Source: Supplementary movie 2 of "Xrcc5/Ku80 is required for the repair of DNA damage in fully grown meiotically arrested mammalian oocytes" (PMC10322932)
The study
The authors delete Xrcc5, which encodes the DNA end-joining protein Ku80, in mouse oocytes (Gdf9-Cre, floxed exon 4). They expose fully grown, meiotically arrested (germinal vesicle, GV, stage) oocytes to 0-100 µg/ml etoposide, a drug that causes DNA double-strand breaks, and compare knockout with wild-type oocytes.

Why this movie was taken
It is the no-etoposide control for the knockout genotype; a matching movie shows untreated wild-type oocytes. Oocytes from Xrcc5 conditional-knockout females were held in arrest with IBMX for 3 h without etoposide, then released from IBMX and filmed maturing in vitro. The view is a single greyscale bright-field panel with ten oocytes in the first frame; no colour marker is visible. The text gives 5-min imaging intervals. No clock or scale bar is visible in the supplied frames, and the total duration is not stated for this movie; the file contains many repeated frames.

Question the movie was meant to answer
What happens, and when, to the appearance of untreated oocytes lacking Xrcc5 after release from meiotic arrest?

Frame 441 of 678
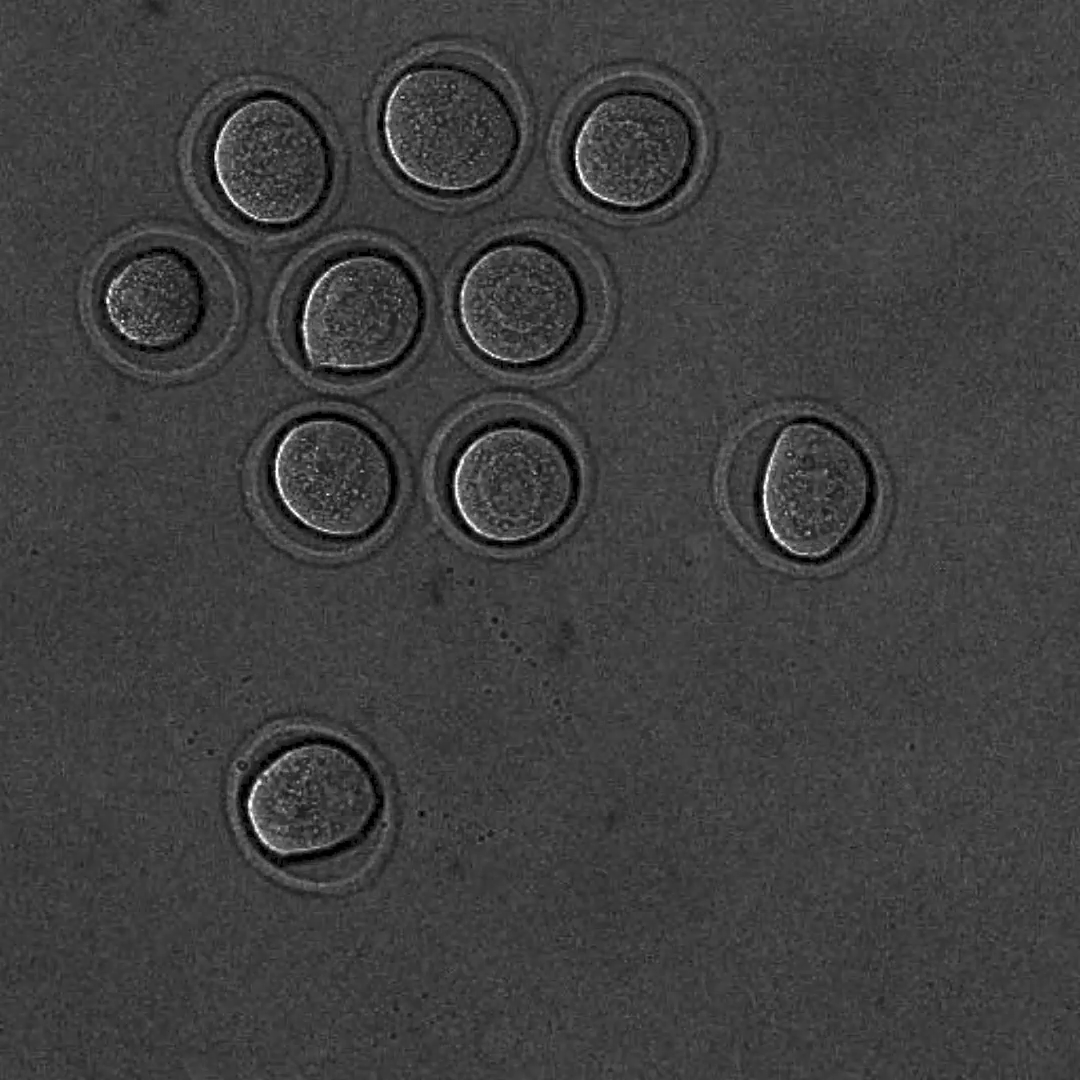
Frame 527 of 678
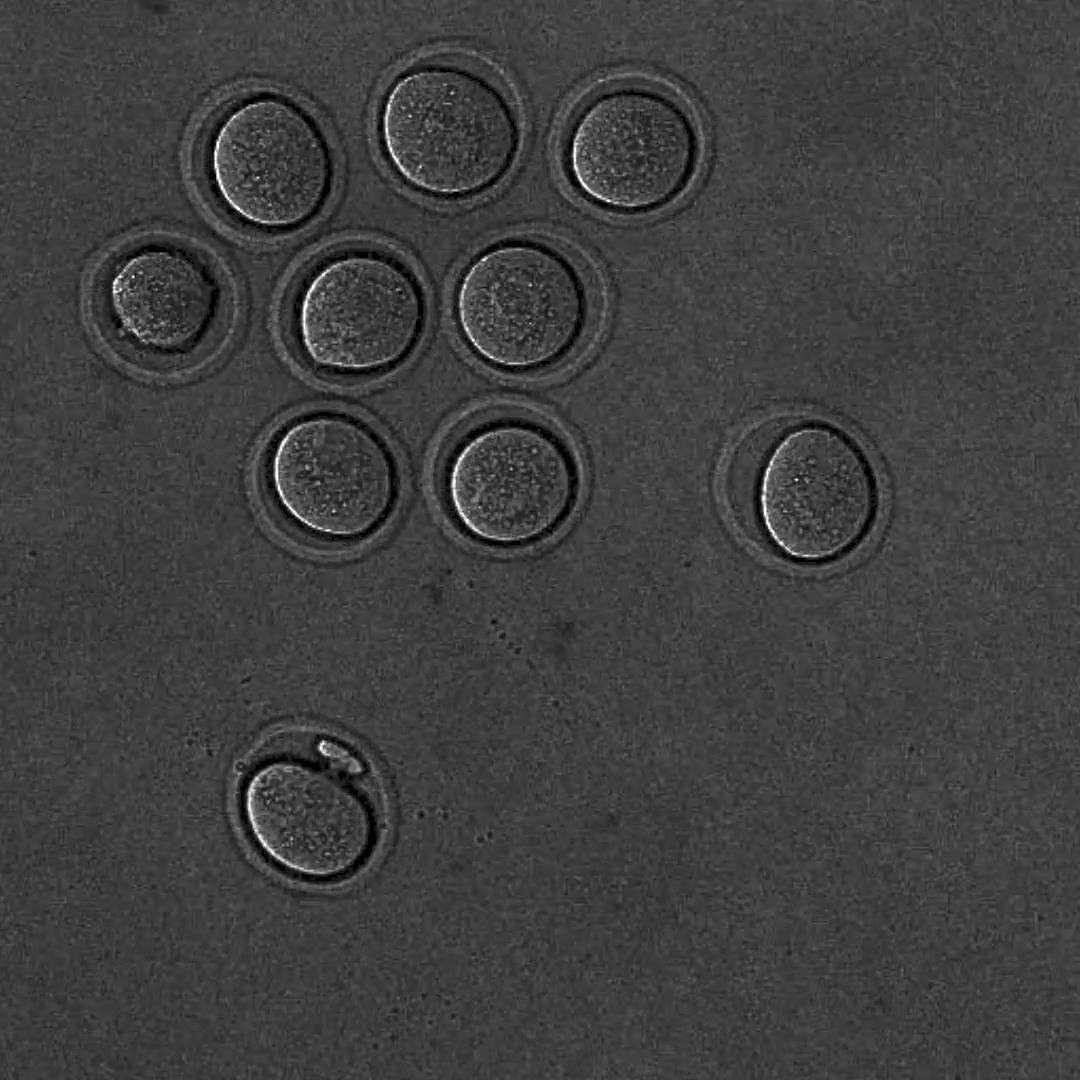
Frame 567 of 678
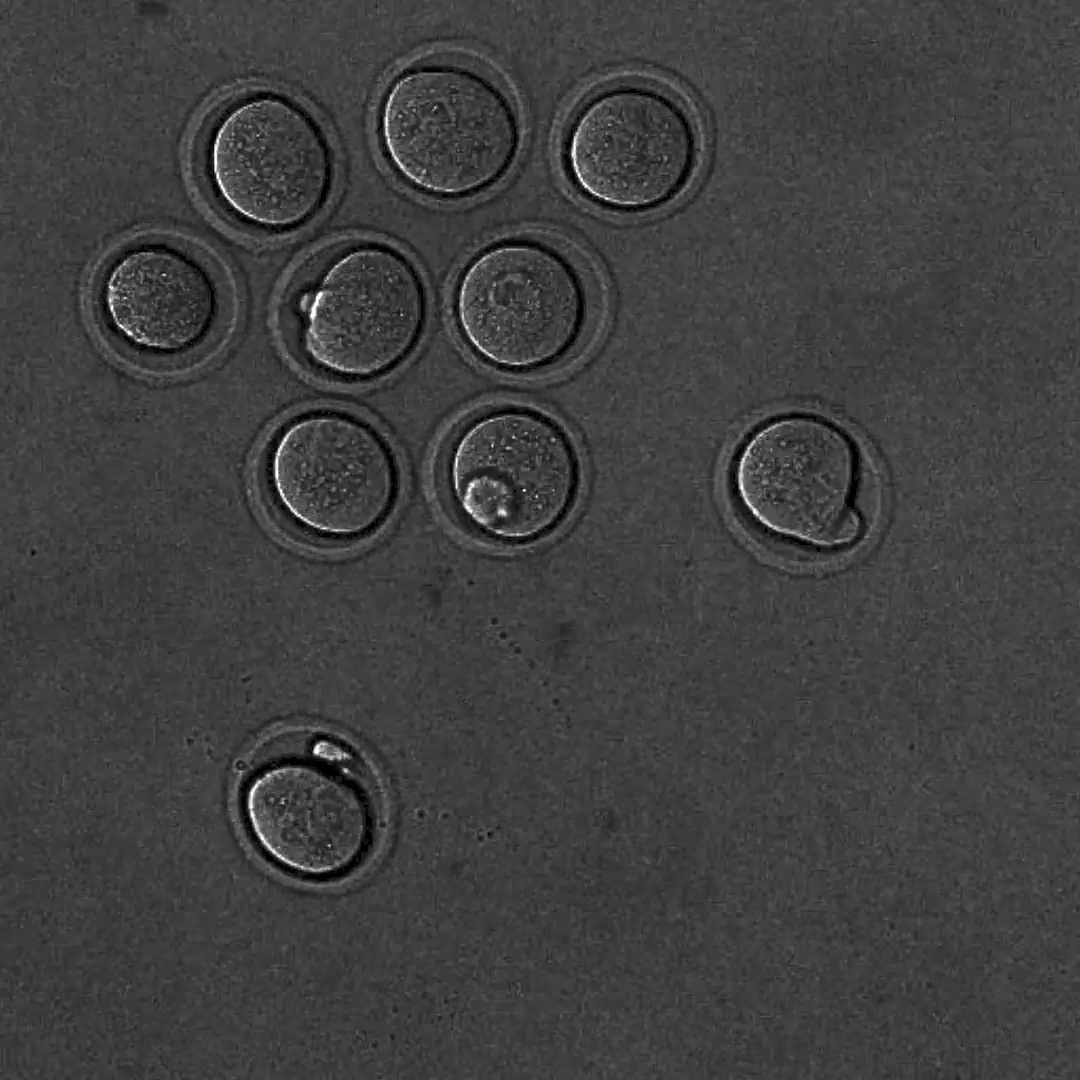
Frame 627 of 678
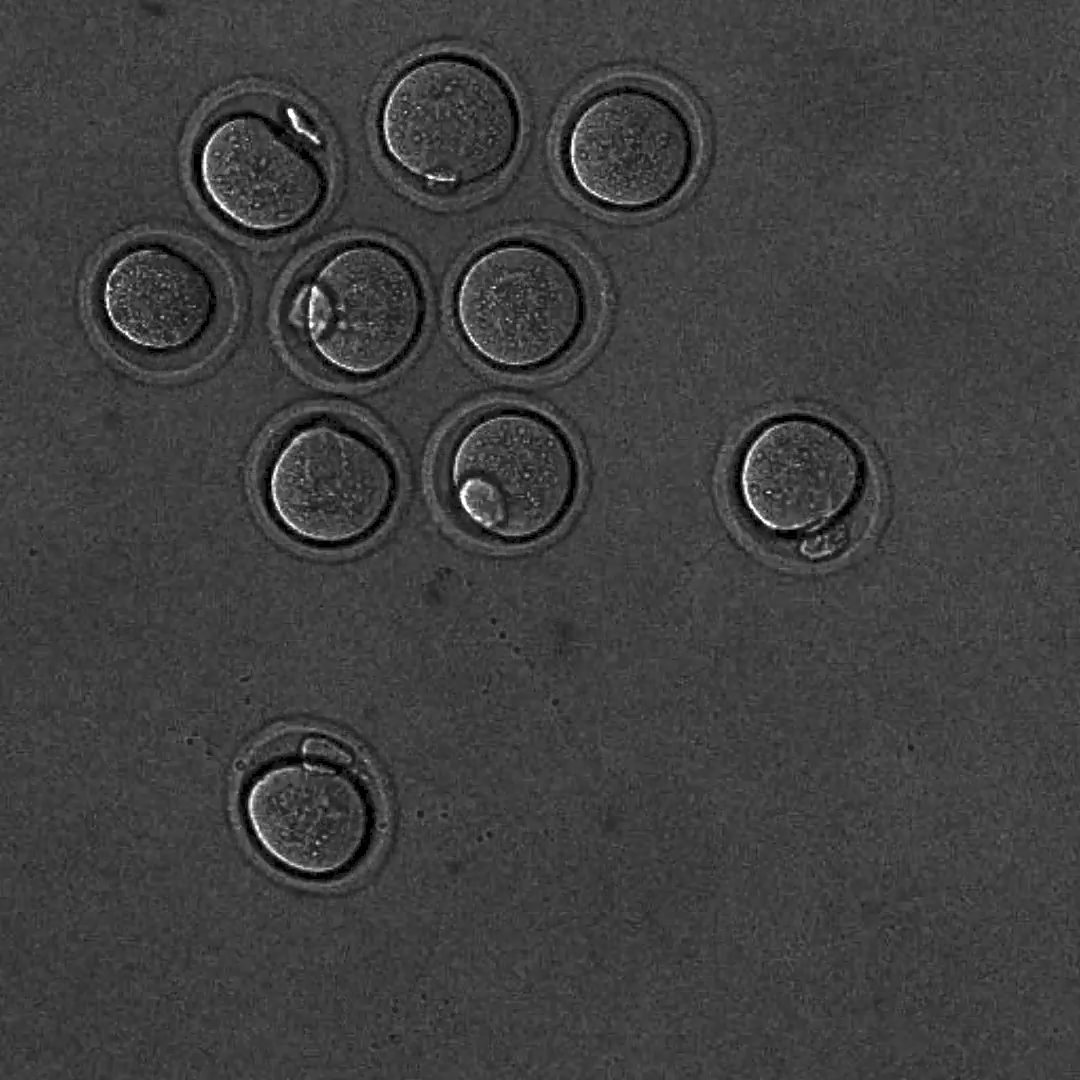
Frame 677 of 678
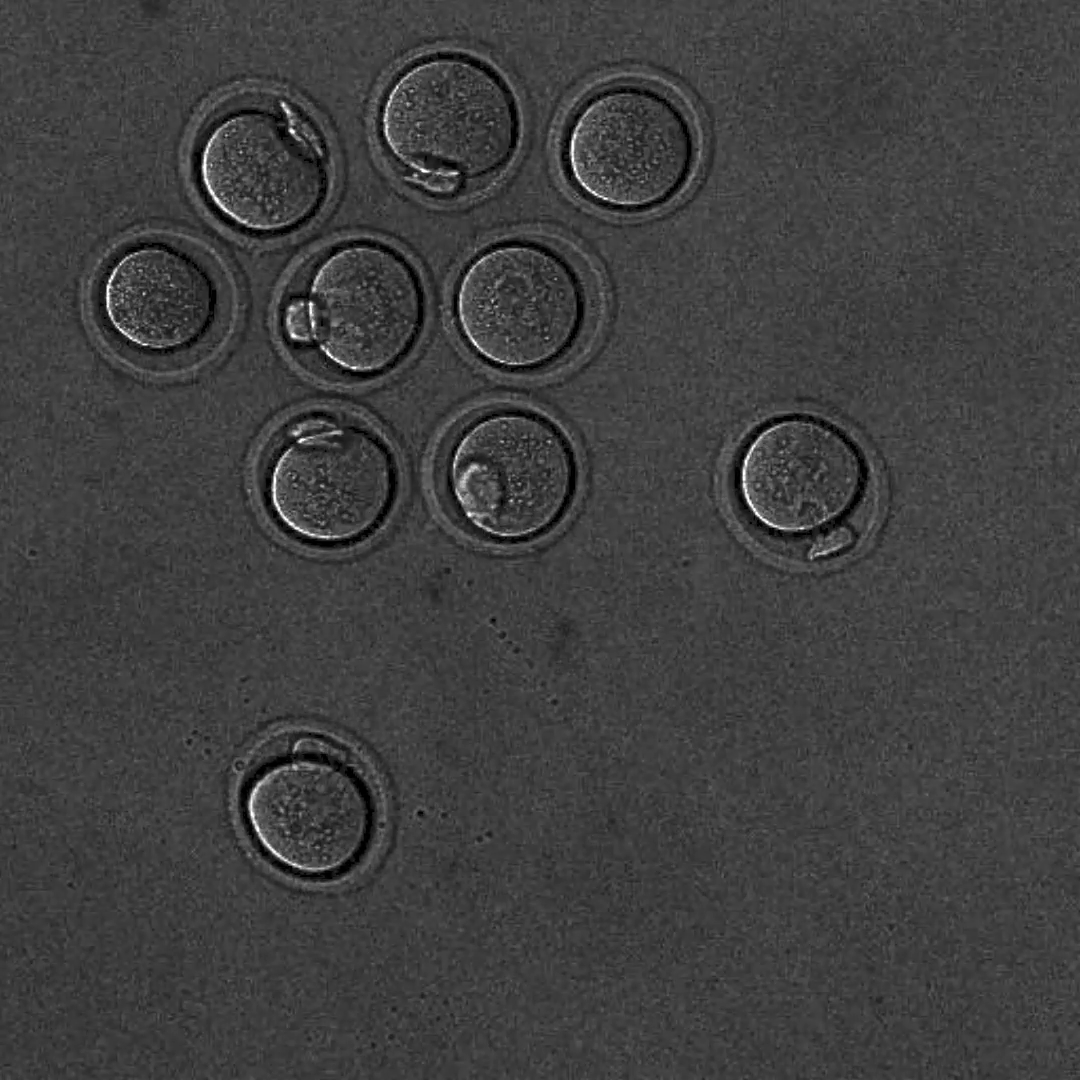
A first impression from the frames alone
Whole-surface convulsion of one oocyte around polar body extrusion, with full recovery. Seen: the cell is smooth at 561 and has a small bud at 567. At 580 its whole outline and face are covered in lobes and folds, as if fragmenting. By 599 it is smooth again, with one polar-body-like mass and a few granules at the cortex. At the stated interval the episode lasts roughly half an hour. No other dividing cell in the sampled frames does this. Inference: the instability is global rather than limited to the polar cortex, so it may be runaway actomyosin contractility at anaphase, a cytokinetic signal spread over the whole cortex, or sudden release of membrane or tension stored by the long-lived pointed contact this cell kept until about frame 527. Recovery argues against apoptotic fragmentation. It could be a rare reversible failure of contractile polarity, and the chromosomes may have missegregated.

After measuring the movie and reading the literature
Egg briefly blisters while shedding its polar body
While pinching off its polar body, one untreated Ku80-lacking mouse egg (1 of 16 dividing eggs inspected) showed lobes on one side and across its face for roughly 10 minutes, then became smooth again.

What cannot be tested comes first: there is no label for myosin, membrane or chromosomes, only one focal plane, and one cell. The finding is an appearance, not a mechanism.

An oocyte divides very unequally, and its surface should deform mainly where the polar body forms. In this untreated knockout movie one oocyte does more. It is smooth at frame 559, flattens on the left at 563, buds at 567, adds a cluster of small blebs at 573-577, and at 581 is lobed over its left half and face. By 585 the face is nearly smooth, and by 589 only the polar body and a granule or two remain. Neighbours are unchanged in the same images, so an imaging fault is unlikely.

The first reader overstated the extent. Roughness rises at the polar-body side, top and bottom, but the opposite 150 degrees of outline is unchanged (0.57 pixels before, 0.45 at the peak). Strong lobing across the face lasts about one to two acquired images, nominally 10 minutes; half an hour is the whole division.

By eye this is 1 of 7 knockout and 0 of 9 wild-type extrusions. The numbers are less decisive. Seven of eight interior sectors exceed 1.5 times baseline here, against at most five elsewhere, but wild-type oocyte 6 has a higher median ratio while looking smooth. Outline roughness measured alike in all 16 peaks at four sectors here and also in wild-type 9. Whole-cell texture does not single it out.

Wild-type oocyte 4 shows a weaker, local version, and both it and the knockout cell had been cornered for hours. Other angular cells divided cleanly, so the link is only a lead.

My preferred reading is brief blebbing at cytokinesis, spreading from the polar side; contractility as the driver is inferred. Fragments lying over a smooth egg remain possible. Nothing points to Ku80: without drug the genotypes do not differ in DNA-damage staining or in completing meiosis I.

The paper calls untreated oocytes normal and reports fragmentation only in knockouts at 100 ug/ml; none of its seven figures shows this event. The nearest result I opened is cortex-wide membrane ingression during polar body extrusion in worm oocytes. What remains new is one reversible, one-sided episode in a mouse oocyte. The literature search was shallow and limited to open-access papers. It is a low-interest single-cell curiosity.

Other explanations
1. Polar body or small fragments lying over a smooth egg: about 25%. For: separate small blebs at 573-577, granules left at 589-597, smooth far outline, and ordinary polar bodies over the egg raise the same texture measure. Against: top and bottom outlines themselves roughen and recover, and the central lobes vanish within one image. One focal plane cannot exclude it.
2. Tension or membrane released from the earlier corner, as a contributing cause: about 15%. For: timing and WT oocyte 4. Against: corner gone by about 551, before onset; other angular cells divide cleanly.
3. Ku80 loss or endogenous DNA damage as cause: about 3%. Against: 1 of 7 knockout extrusions; untreated genotypes show no difference in gammaH2AX or MI-to-MII completion.
4. Apoptotic fragmentation: under 3%; smooth to frame 677.
5. Imaging or codec artefact: under 2%; develops over several acquired images with neighbours unchanged.
6. Chromosome missegregation as consequence: not testable.
(2 and 3 are upstream causes and can overlap with the best reading.)

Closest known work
Nearest opened: PMC7571700 (keyword passages): C. elegans oocytes, membrane ingressions throughout the cortex during meiosis I, few in controls and excessive in cls-2 mutants. Same: cortical deformation beyond the polar site at extrusion. Differs: worm, ingressions rather than lobes, spindle mutant with frequent extrusion failure. Left as new: one reversible, one-sided lobing episode in a mouse oocyte that still kept a polar body.
PMC6168559 (opened, passages): mouse MI, anaphase F-actin burst drives a protrusion; protrusions can recede. Local to the spindle.
PMC3179692 (opened, passages): mouse second polar body, myosin-dependent cap protrusion and local furrow.
PMC3256179 (opened, passages): furrow regression and symmetric MI division; no blebbing passage returned.
PMC11099657 (opened, passages): mouse time-lapse IVM; nothing on surface blebbing returned.
PMC3878103 (opened, passages): MKlp2 inhibition blocks extrusion; no lobing in those passages.
Not opened (abstract openings only): PMC10569601, PMC7125192.

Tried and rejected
Whole-disc texture did not separate the event from ordinary polar bodies over the egg. Sector texture singles the cell out by count (7 of 8) but not by median ratio (WT 6). Re-centred outline roughness across all 16 extrusions was not specific (4 of 8 in this cell and in WT 9). 'Whole surface' rejected: right outline unchanged. 'No other cell does anything like it' narrowed: WT oocyte 4 has a weaker local version. Drug-induced fragmentation in movie 12 compared: discrete round blebs over a long period and far earlier in the file; reversible too, but different in timing and look.

